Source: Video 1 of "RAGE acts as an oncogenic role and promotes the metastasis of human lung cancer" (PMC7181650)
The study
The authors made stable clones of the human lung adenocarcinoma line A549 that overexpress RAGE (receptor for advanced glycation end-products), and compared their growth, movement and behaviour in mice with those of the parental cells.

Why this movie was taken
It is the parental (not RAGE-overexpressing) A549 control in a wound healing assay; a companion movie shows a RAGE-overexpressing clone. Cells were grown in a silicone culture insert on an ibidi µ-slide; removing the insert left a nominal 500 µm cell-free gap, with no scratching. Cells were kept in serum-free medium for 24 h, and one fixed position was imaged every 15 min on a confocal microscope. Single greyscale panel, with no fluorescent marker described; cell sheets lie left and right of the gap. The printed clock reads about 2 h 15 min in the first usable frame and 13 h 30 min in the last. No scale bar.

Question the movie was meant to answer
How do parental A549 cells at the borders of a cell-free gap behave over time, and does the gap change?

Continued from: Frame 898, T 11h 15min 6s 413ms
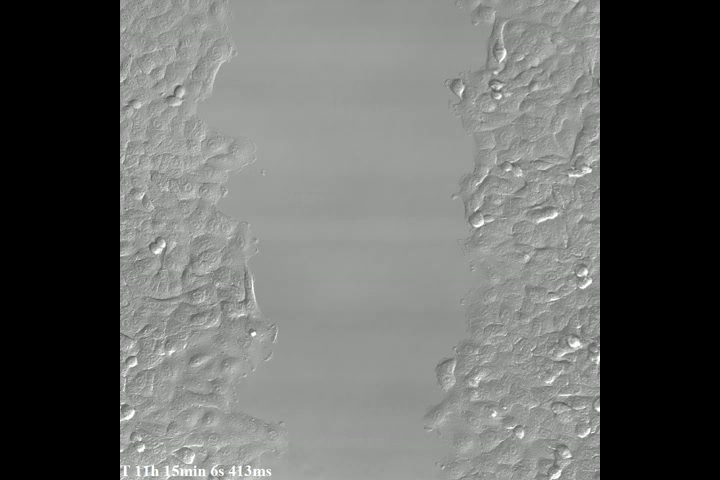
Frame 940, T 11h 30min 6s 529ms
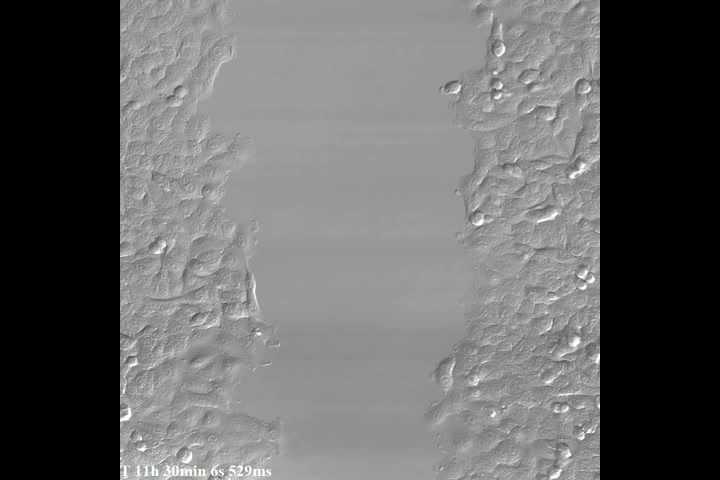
Cells keep entering and leaving mitosis while both borders creep on, and the divisions are now mostly in the right sheet. Deep in that sheet, the two touching round bodies become three, so one has probably divided; this favours a rounding neighbour over a sister for the second body. Lower down, an oval cell resolves into a touching pair, a nearby sphere turns heavily blebbed (cytokinesis or death), and a round cell closer to the border flattens, presumably regaining grip. A new sphere appears at the far upper right. The teardrop cell at the upper border also rounds up while keeping a long tether, as expected if retraction fibres or residual adhesions hold a mitotic cell.

The elongated right border cell contracts into a small, refractile oval, which could be mitotic entry or simply loss of grip. The sphere at the mid-height edge stays undivided.

On the left, an irregular cell near the bottom becomes spherical, while the ruffled lamellae below the taut cell only rearrange their edges. The gap narrows by under 1% in this quarter hour, bringing total closure to about 30%.

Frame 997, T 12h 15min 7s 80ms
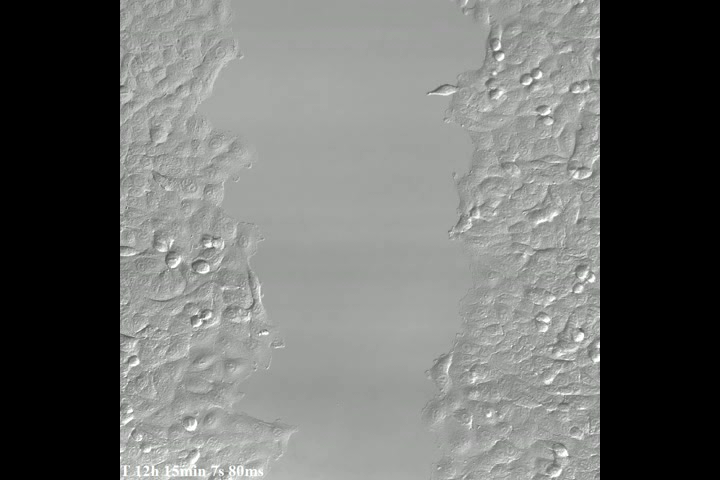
Mitosis sweeps through neighbouring cells in both sheets while a few border cells reach farther into the gap. Behind the upper right border, two angular cells become spheres by 11 h 45 min and touching pairs by 12 h; the far upper right sphere also divides by then. The tethered teardrop cell becomes a pair still lying along its tether, which fits retained attachments guiding where daughters settle. At the mid-height right edge, the sphere blebs violently at 11 h 45 min, then gives way to spreading bodies with a point into the gap, probably daughters re-adhering after cytokinesis.

In the left sheet, two cells round and divide by 12 h 15 min as neighbours round up; a lower sphere carries a central bar, possibly aligned chromosomes.

The contracted right border cell re-extends into a spindle without dividing, favouring lost grip over mitosis. The lowest left finger sharpens and advances its tip modestly, but the gap stays wide open.

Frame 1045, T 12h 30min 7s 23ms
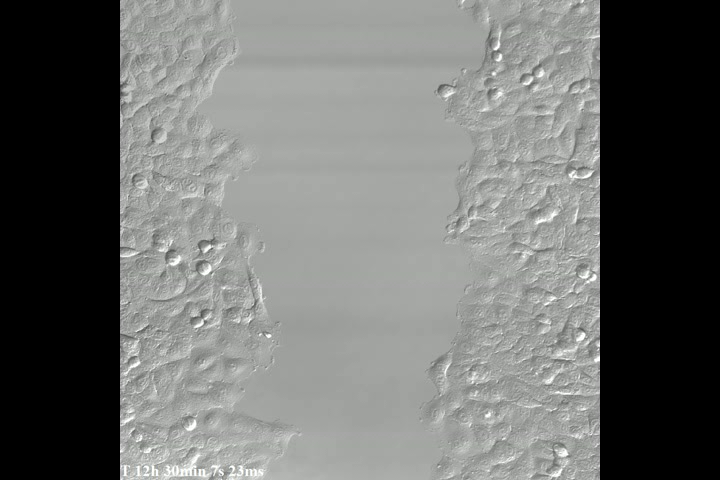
Daughter cells are respreading across the right sheet as another round of mitotic entry starts in the left. Behind the upper right border, one recent pair flattens into the layer and another loses much of its roundness, while two more stay mostly spherical. Lower down, a pair also flattens. Deeper in, a small rounded cell and a lens-shaped neighbour, already meeting along a straight edge at 12 h 15 min, become more distinct, so that line is probably their shared boundary and gives no evidence of a new division.

In the upper left sheet, two cells become spheres, probably entering mitosis, and an oval neighbour near mid-height rounds fully. The lower sphere with a central bar remains undivided.

The spindle-shaped right border cell withdraws its leading point again and becomes a compact, lobed body, so its re-extension did not secure a lasting grip. The daughters at the mid-height right edge swap their point for a blunter, lobed front. Left lamellae reshape their ruffled edges, and the lowest finger advances only marginally, so the gap stays wide open.

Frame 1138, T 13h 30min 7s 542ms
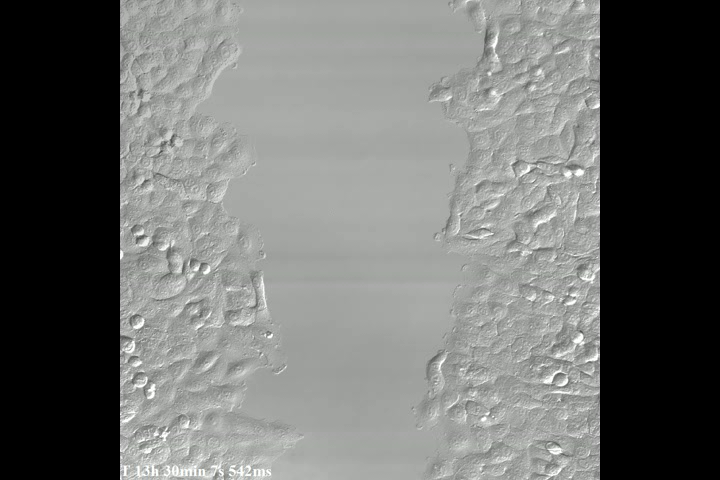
Cells finish another round of divisions as the borders complete a slow advance, so the parental gap has lost about a third of its first width but is still open at 13 h 30 min. In the left sheet, the sphere with the central bar becomes a pair by 13 h, supporting the aligned-chromosome reading. Upper left spheres also divide and the daughters turn ragged and flatten, while new spheres appear deep in the lower part. Behind the upper right border, recent pairs flatten or elongate. A smooth, ring-like body appears in the lower right sheet by 13 h 30 min, perhaps a vacuole or a rounding cell.

The lobed right border cell again pushes out a point, and a lower angular neighbour bends into a crescent, probably through contraction. The left lamella below the taut cell advances with a curled ruffle, and the lowest finger gains slightly.

Over 11 hours, restless protrusions that often collapsed still carried both sheets forward at an almost constant rate, so many small gains accumulated while cells kept dividing. The steadiness gives no sign of a stall, but the movie cannot tell how far crawling, spreading or added cells drove the advance, and alone it cannot show RAGE's contribution.

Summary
The two parental A549 sheets closed about a third of the gap by advancing mostly as attached layers while still dividing. At 2 h 15 min, nearly straight borders faced bare substrate. The gap was about 10% narrower by 5 h 15 min, 18% by 8 h, 26% by 10 h 30 min and 35% by 13 h 30 min, an almost constant pace that left increasingly uneven fronts. Individual protrusions often collapsed and rebuilt, yet small gains accumulated. This fits actin-driven protrusion, adhesion and actomyosin pulling, although none was labelled. Serum-free medium did not stop mitosis: cells rounded, split and respread, often within an hour, including border cells at 5–6 h. Division added cells and temporarily loosened some, but the movie cannot separate its contribution from crawling or spreading.

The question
Parental border cells protrude, retract, sometimes divide and move forward mostly attached to their sheets. The gap narrows by roughly a third between 2 h 15 min and 13 h 30 min but does not close; the right sheet contributes slightly more (about 56%) than the left. Taking the first usable width as about 500 µm gives roughly 8 µm/h per border, only an estimate because there is no scale bar and the borders may already have moved. In the companion RAGE-overexpressing movie, the gap starts somewhat wider in the image and loses about half its width over the same clock times. That fits faster closure with RAGE, but one position of each cannot show variability or prove cause, and closure after 13 h 30 min is not seen here.

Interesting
First, a short stretch of the upper left border hardly moves from 2 h 15 min to 13 h 30 min while cells on either side advance, so it becomes a bay. Poor local substrate or a tense actomyosin edge could hold it. In other epithelia, concave edges close by purse-string-like movement and convex ones by lamellipodial crawling (PMC12527913). The stall is clear, its cause unknown. Actin and myosin imaging, laser cutting of the edge and matrix recoating would test this.

Second, the elongated upper right border cell reaches well ahead by 8 h, when a narrow strip seems to separate it from the sheet. The sheet spreads up to its rear by 9 h 15 min, and its tip gains little afterwards. It may be a scout with poor traction rather than a leader pulling followers. I am moderately confident; traction microscopy, paxillin imaging and ablation of that cell would test it.

Third, neighbouring cells often divide close together in time, notably in the left sheet around 10–10 h 30 min. Shared lineage, local stretch or chance could explain this. Divisions are clear, synchrony is tentative. FUCCI lineage tracking against randomised division times, plus mitotic blockade to measure the effect on closure, would help.

